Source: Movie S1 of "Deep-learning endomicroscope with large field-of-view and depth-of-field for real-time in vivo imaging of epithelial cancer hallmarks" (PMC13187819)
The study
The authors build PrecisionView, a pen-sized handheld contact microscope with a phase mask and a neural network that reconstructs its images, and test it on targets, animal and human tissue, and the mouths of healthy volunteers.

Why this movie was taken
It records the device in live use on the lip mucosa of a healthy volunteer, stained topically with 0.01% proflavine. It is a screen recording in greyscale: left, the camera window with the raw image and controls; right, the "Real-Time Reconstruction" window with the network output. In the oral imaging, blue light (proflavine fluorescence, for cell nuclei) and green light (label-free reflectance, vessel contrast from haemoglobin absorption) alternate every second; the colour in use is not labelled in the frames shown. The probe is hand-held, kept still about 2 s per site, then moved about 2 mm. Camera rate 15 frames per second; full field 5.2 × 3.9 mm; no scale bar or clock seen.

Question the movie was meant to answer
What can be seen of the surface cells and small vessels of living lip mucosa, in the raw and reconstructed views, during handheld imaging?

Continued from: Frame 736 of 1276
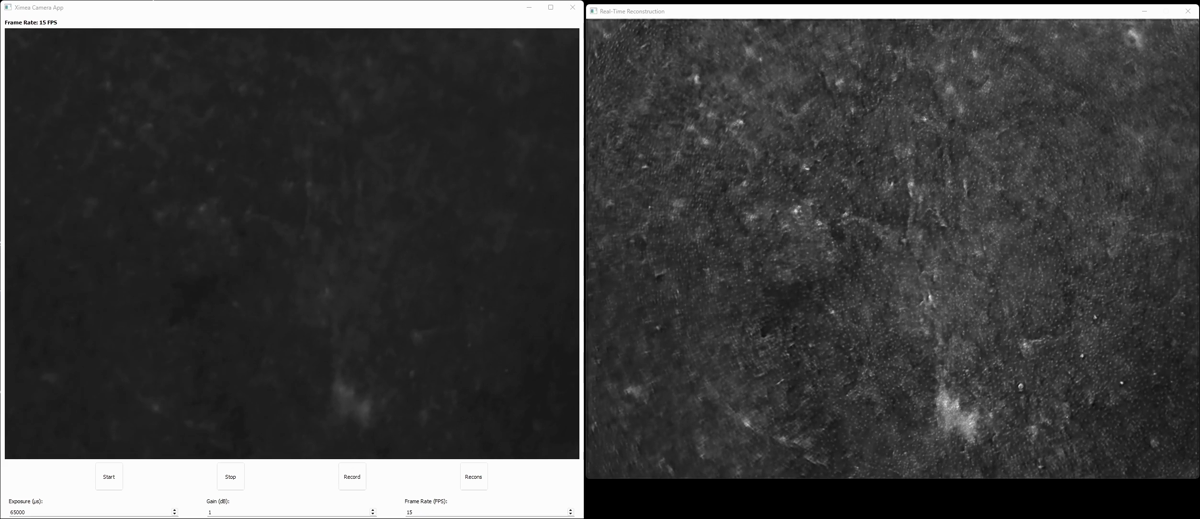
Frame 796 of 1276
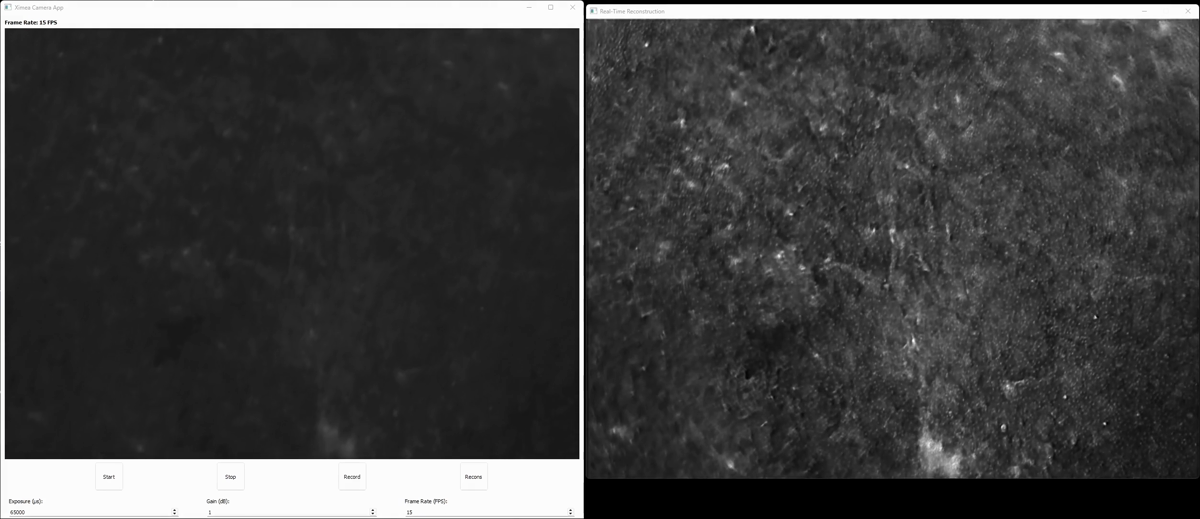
The lip mucosa creeps by less than about 0.1 mm while its vessels are shown, then slides about 0.3–0.4 mm, slowing by the end. Before the slide, the venous confluence, linked tributaries and kinked twigs are still blood-filled, with no clear change in calibre. The large dye-holding patch and the broken line leading into it move by nearly the same amount. This fits material held in a shallow crease of the mucosa rather than floating mucus.

The dim spot moves with them, and in raw fluorescence it now has an angular, fairly crisp outline, unlike the soft-edged vein below. That suggests a superficial area with less dye, perhaps where surface cells have shed or stain penetrated poorly, lying over the fainter shadow that blood casts.

The epithelium's nuclei remain separate, evenly spaced dots toward the right as motion slows, with no obvious crowding.

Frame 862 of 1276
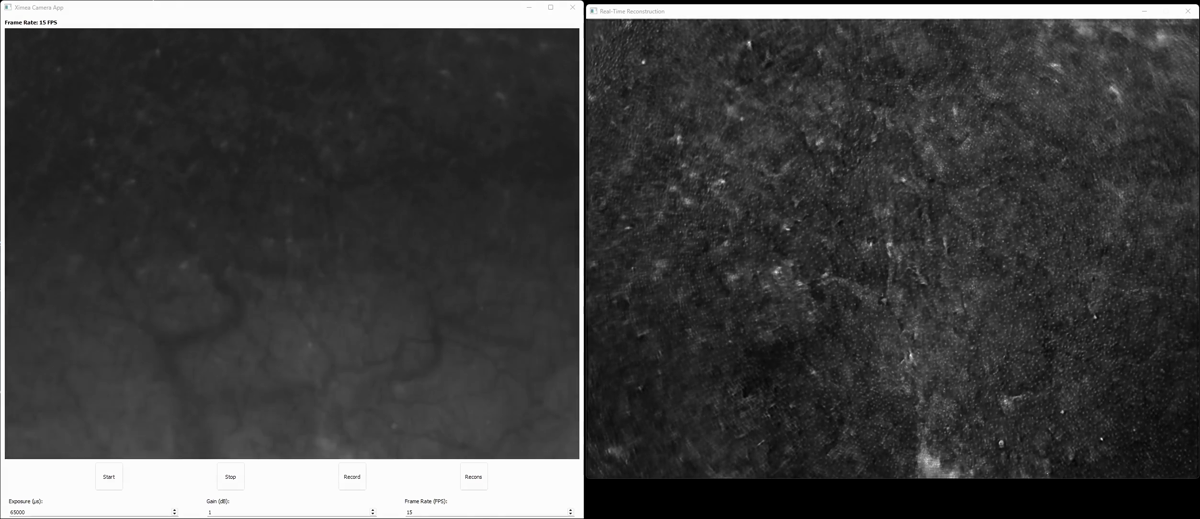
The lip epithelium settles after its slide, and over about two seconds its surface patches and underlying veins drift together by only about 0.1–0.2 mm. Nuclei now show as separate, evenly spaced dots over a wider area, including across the centre. This supports motion as one cause of the earlier smearing, although the lower left remains unreliable.

In the intervening vessel view, the main venous confluence stays blood-filled, with no clear calibre change. Away from it, a second hub gathers several tributaries into the curved vein seen earlier as an arc. That vein bends back toward the lower tributary of the main trunk, so the hub may drain into the same trunk; the last stretch is too blurred to prove the join.

The dim fluorescence spot returns over the main confluence, but one of its angular arms departs from the vein's course and no matching dark patch appears under green light. This further favours superficial cells with less dye as its main cause, added to the fainter shadow cast by blood. The vessels emerging in only the lower raw field reflect lamp switching, not refilling.

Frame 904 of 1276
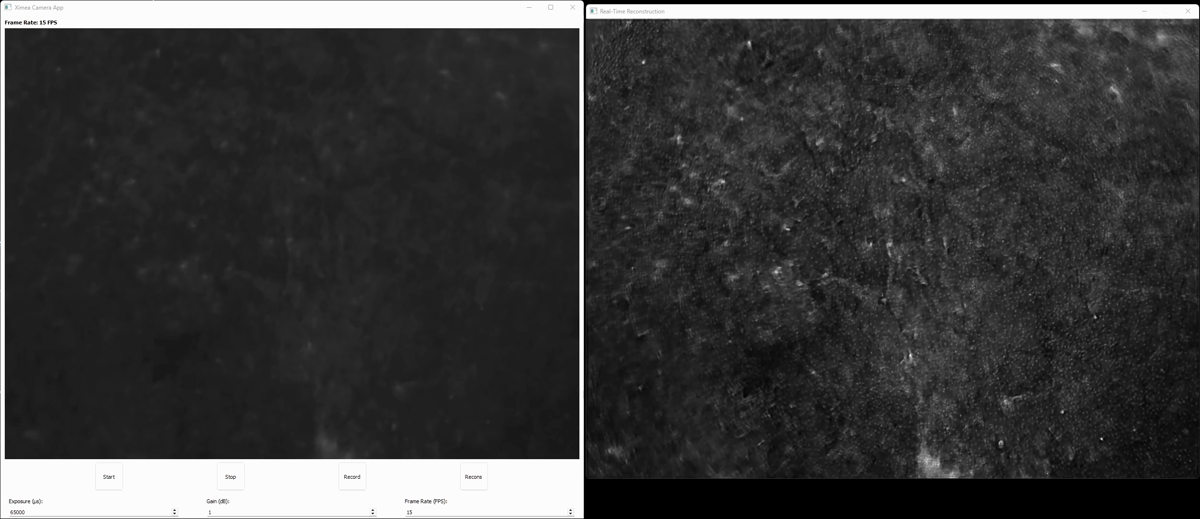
The lip mucosa is nearly motionless: over about 1.4 seconds its surface patches and veins shift by less than about 0.05 mm, and neither epithelium nor vessels visibly change. The confluence, second hub and kinked twigs stay blood-filled for nearly one second, about one heartbeat at a normal resting rate, with no visible pulsing of calibre. That is compatible with low-pressure venules and small veins, though too brief and sparsely sampled to rule out small pulsations.

When proflavine fluorescence returns, the epithelium shows its evenly spaced nuclear dots, with the brightest small spots in their former places. This repeatability makes them more likely tissue structures than random reconstruction noise.

At rest, the dim spot overlaps the confluence quite closely, with arms roughly along the tributary and trunk, and most large veins in the field also lie under slightly dimmer fluorescence. Blood therefore contributes, but the spot is the darkest place and other equally dark veins cast only a faint shadow, so less dye in the surface cells probably supplies the rest.

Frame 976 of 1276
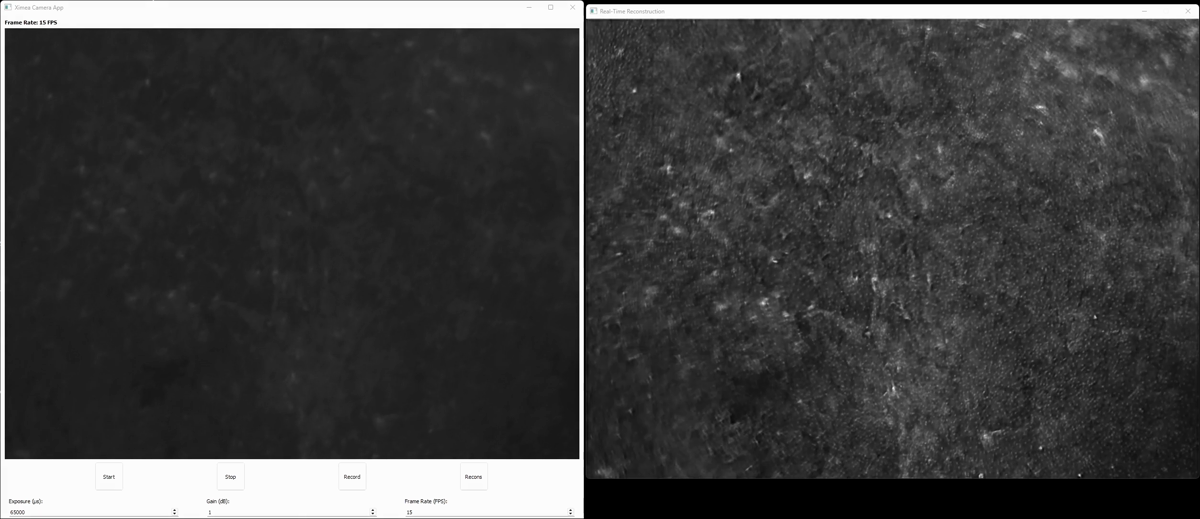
The lip mucosa slides slowly again, by about 0.3 mm over 2.4 seconds, carrying epithelium and vessels together. The drift continues through the vessel view and is still slight at the end. The largest dye-holding patch has therefore left at the field's lower edge, rather than being shed or washed away; smaller patches keep their spacing and move equally.

The lip's venous plexus stays blood-filled, with the confluence and second hub unchanged in calibre. As the tissue slides, the broad sideways veins upstream of the main confluence are shown well: their soft edges contrast with the sharp twigs crossing above, again fitting a superficial capillary bed over deeper collecting veins. The second hub gathers a fan of tributaries into one curved vein that bends back toward the trunk. The changing brightness around the vessels looks like lighting or display scaling, since none empties or fills.

In the epithelium, nuclei return as evenly spaced dots, best on the lower right, without obvious crowding. The dim spot travels with the tissue; less dye at the surface and blood beneath probably both contribute.

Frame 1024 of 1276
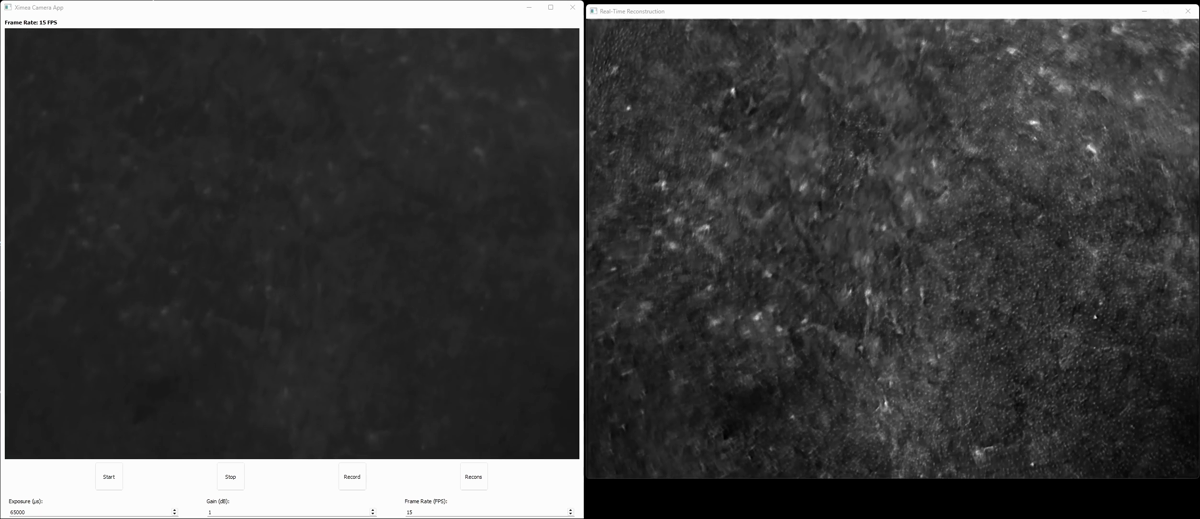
The lip mucosa drifts only about 0.15 mm over 1.6 seconds: it creeps on through the vessel view, slows without clearly stopping, then continues under proflavine. Epithelium and vessels again travel together. The venous confluence, second hub and sideways veins stay blood-filled, with no clear change in calibre. Loss of upper vessel contrast as the lamps switch accompanies a bright veil from superficial material, so blood has not left those vessels.

The epithelium now shows its nuclei especially clearly on the right as separate, evenly spaced dots, with no obvious crowding, while the upper centre turns streaky. Because both areas move by similar amounts, motion alone does not explain the difference; local contact, surface relief or reconstruction probably contributes.

The dim fluorescence spot remains near the confluence, but its lower arm points away from the trunk. This fits uneven staining or surface relief as the main cause, with a weaker contribution from blood.

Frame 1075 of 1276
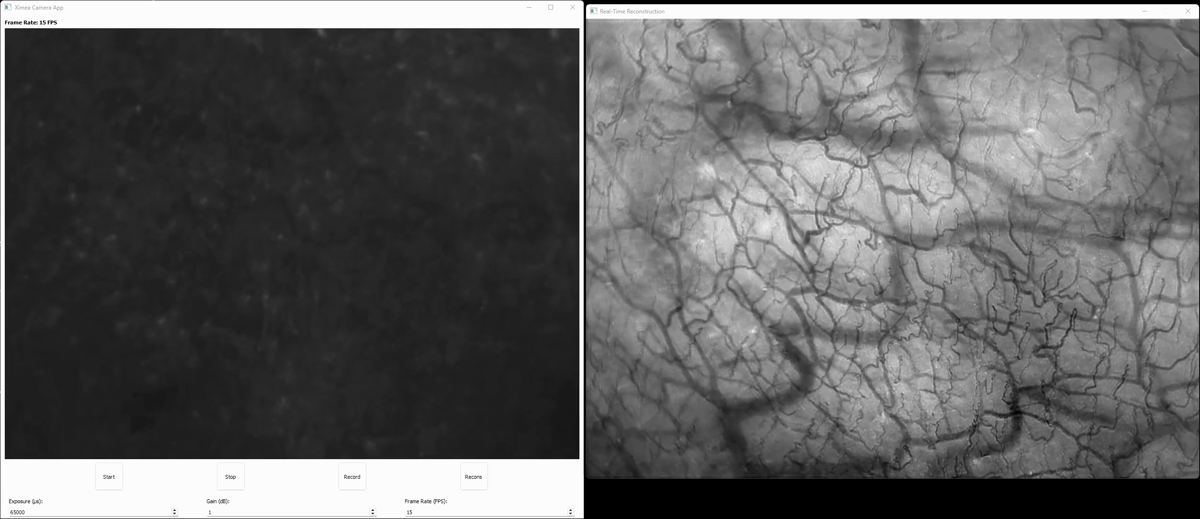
The lip mucosa settles again: the slow creep ends during the proflavine interval, after about 0.1 mm of movement, and the vessels then hold almost still for nearly one second. Both venous confluences, the broad sideways veins and the kinked capillary twigs remain blood-filled, with no visible pulsing or change in calibre. Blood is therefore not being visibly squeezed out as the probe rests here, although flow is still unresolved.

Because the tissue barely moves, the two views can be compared directly. Over the preceding slides the vessels have shifted sideways about 0.07 mm farther than the surface cells above the confluence, and the dim fluorescence spot has stayed with the surface cells. Its lower arm also diverges from the trunk. Most of the spot is therefore probably superficial, from thinner dye or surface relief, with blood adding only part of the dimming.

At the end, superficial bright patches appear over the vessels in the reconstruction while the raw view is already fluorescent. This fits mixed illumination, not dilution or loss of blood. Between the vessel views, nuclear dots remain evenly scattered on the right.

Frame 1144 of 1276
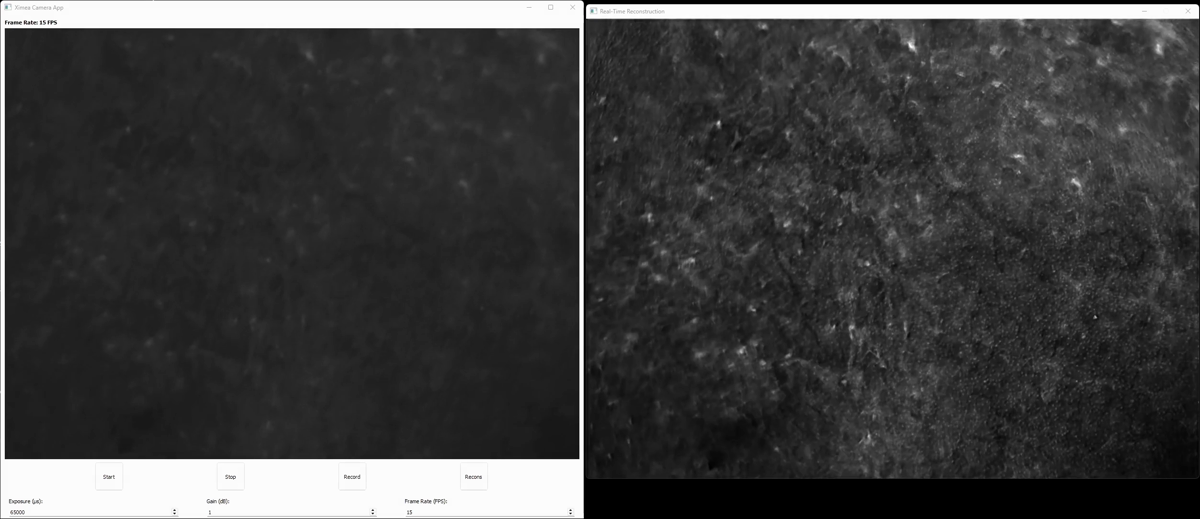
The lip mucosa stays nearly motionless through the first proflavine interval, then slides again as the vessels are shown, by about 0.25 mm in all, most of it late in that view. Surface patches and veins shift in the same direction, so the hand or lip has probably moved and carried epithelium and lamina propria together. Both confluences, the sideways veins and the kinked twigs stay blood-filled with unchanged branching, and I see no clear change in calibre, even as sliding resumes.

A few parallel bright strands near the centre of the field are present during the still period and return displaced with the tissue. They are therefore not motion smears; fine surface creases or mucus strands holding dye are likelier.

After the slide, the epithelium again shows evenly spaced nuclear dots at the lower right, without obvious crowding. The dim spot travels with the main confluence, but this interval does not settle its cause.

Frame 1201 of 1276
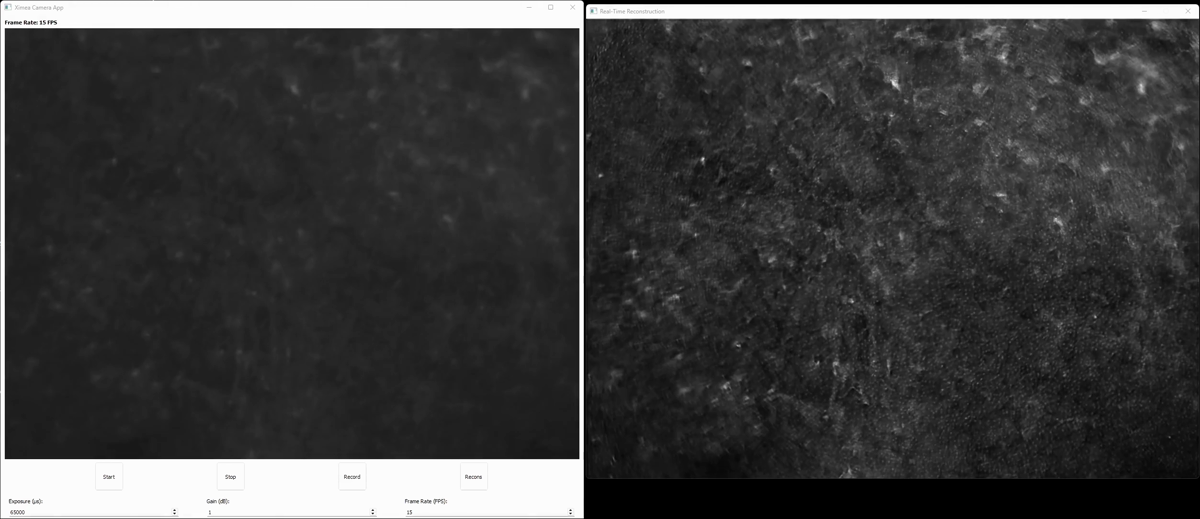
The lip mucosa keeps sliding, by about 0.3 mm over 1.9 seconds, with surface patches and veins carried the same way; movement continues through the first proflavine interval and is slower while the vessels are shown. The venous plexus stays blood-filled, with no clear change in calibre. The curved vein at the second hub is darker and sharper-edged at its bend than the broad sideways veins, so it probably rises nearer the surface there. Close to it, a few terminal twigs coil tightly among otherwise orderly branches, probably normal capillary loops seen at an angle; dots and waved lines are the usual loop pattern in normal oral mucosa (PMC11718781). Depth is not measured.

The parallel bright strands return with their spacing kept, roughly flanking a short vertical vein. They may border a shallow crease, or blood beneath may dim the strip between them; chance overlap is also possible.

The epithelium still shows evenly scattered nuclear dots, best at the lower right, without obvious crowding. Streaking elsewhere accompanies renewed motion, but reconstruction probably contributes too.

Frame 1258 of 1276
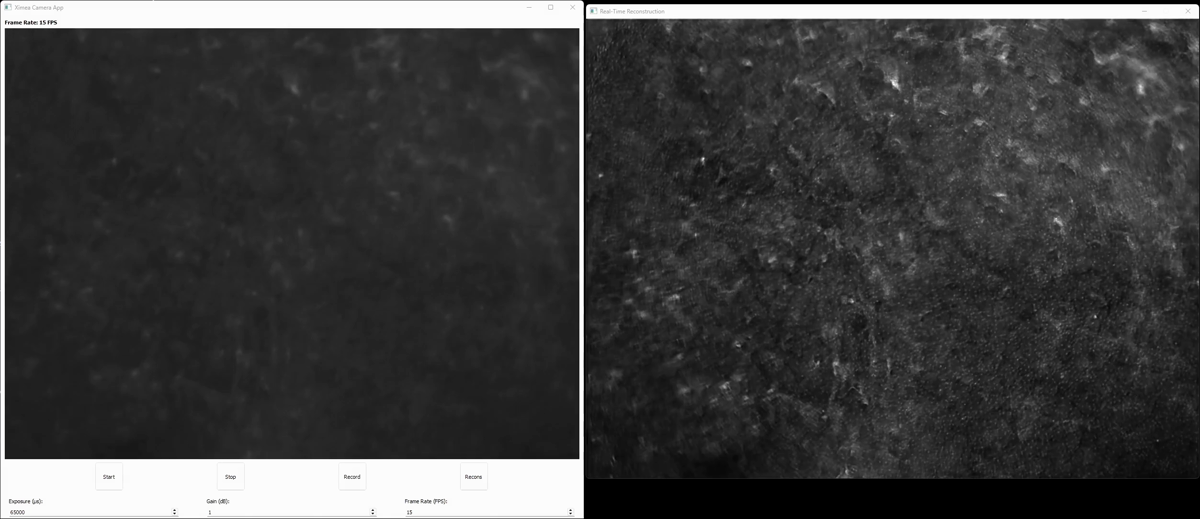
The lip mucosa comes to rest: over about 1.9 seconds its surface patches and veins shift by less than about 0.05 mm. Both confluences, the curved vein and the kinked twigs stay blood-filled for about one second of vessel view, with no visible pulsing or change in calibre.

This stillness lets surface and vessels be compared directly. The dim strip between the parallel dye-holding strands lies closely over the short vertical vein. Across the earlier slides the strands have lagged that vein by about 0.13 mm, while the darkest gap between them has moved from one side of the inner strand to the other and kept over the vein. The strands therefore flank the vein by chance, and the dimming probably comes from blood below absorbing light. Other large veins also lie under fluorescence roughly a tenth dimmer than their surroundings, too faint to outline by eye.

Nuclei and surface patches lag by the same amount, so the epithelium moves as one sheet and the vascular bed shifts a little beneath it. Shear in the connective tissue is likely, though a changing tilt of the probe could contribute.

The epithelium still shows evenly spaced nuclear dots at the lower right, without obvious crowding. Streaking persists elsewhere despite the rest, so reconstruction or contact probably matters more than motion.

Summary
Labial mucosa pairs a shedding epithelium, renewed from below, with a lamina propria whose vessels supply it. Proflavine marks the nuclei of superficial cells; haemoglobin darkens blood-filled vessels. Each view lasts 30 frames, so with one-second alternation the recording lasts about 42 s.

The epithelium showed evenly scattered nuclei from frame 1 (0 s), nearest neighbours about 45 µm apart, without obvious crowding. By frame 385 (about 13 s), the lip had slid nearly 2 mm, exposing a vein and its tributaries beneath sharper twigs. By frame 646 (21 s), linked sideways veins and a second hub appeared. Sliding and brief holds continued to frame 1258 (42 s), nearly 5 mm in all. Nuclei and surface patches moved as one sheet; the vessels followed the same course with a small extra shift. Vessels stayed blood-filled, and tracked veins about 110–160 µm wide showed no clear narrowing or dilation. Each vessel view probably spans about one heartbeat or less, so absence of visible pulsing means little. Raw fluorescence rose slowly in the second half, but reflectance rose too, so lighting or contact is likelier than dye uptake. No remodelling was seen, nor expected so quickly.

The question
Partly answered. Small vessels are shown clearly: frame 646 shows broad, soft-edged veins, a branching network and kinked twigs that are probably capillary loops. The raw view already shows most vessels; reconstruction sharpens the finest ones. Surface cells are shown less completely. Reconstruction reveals separate nuclear dots in frame 1 and at the lower right in frames 976 and 1258, whereas raw fluorescence shows mainly faint patches. Cell borders are not resolved, and streaking makes nuclear shape unreliable elsewhere, even at rest. Frame 385 mixes the two views during switching. Blood flow, vessel depth and the accuracy of individual nuclei are not established.

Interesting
Veins cast a faint shadow in the proflavine view: fluorescence averages roughly a tenth lower over blood-filled vessels throughout, and the shadow stays over the veins as surface landmarks shift. Blood absorption is the likely cause. The darkest spot, near the main confluence, instead stays with the surface cells, so less dye or surface relief probably adds to it. Restaining, surface profiling and brief blanching would separate these.

The epithelium and the vessels do not move identically. The vessels end about 0.13 mm farther sideways than nearby surface strands between frames 559 and 1261, and after the slide near frame 385 they slip back about 0.05 mm while the surface hardly moves. In other people without Sjögren's syndrome, lip epithelium measured about 70 µm and the layer beneath about 190 µm (PMC9108247), so shear within this thin, elastic tissue is plausible; probe tilt is the alternative. Depth-resolved imaging during a controlled slide would test it.

The venous plexus appears linked (frame 646 and later), in line with the rich submucosal plexus surgeons rely on for lip mucosal drainage (PMC13755741). The second hub's curved vein bends back toward the main trunk, but the join is blurred, so separate drainage routes are not shown. OCT angiography and flow imaging during graded pressure would test whether blood can reroute.

Dye-holding patches travel with the nuclei and do not trace most vessels, suggesting adherent shed cells or mucus, some in creases. Attachment is fairly sure; identity is not. Gentle rinsing, mucin staining and cytology would identify them.

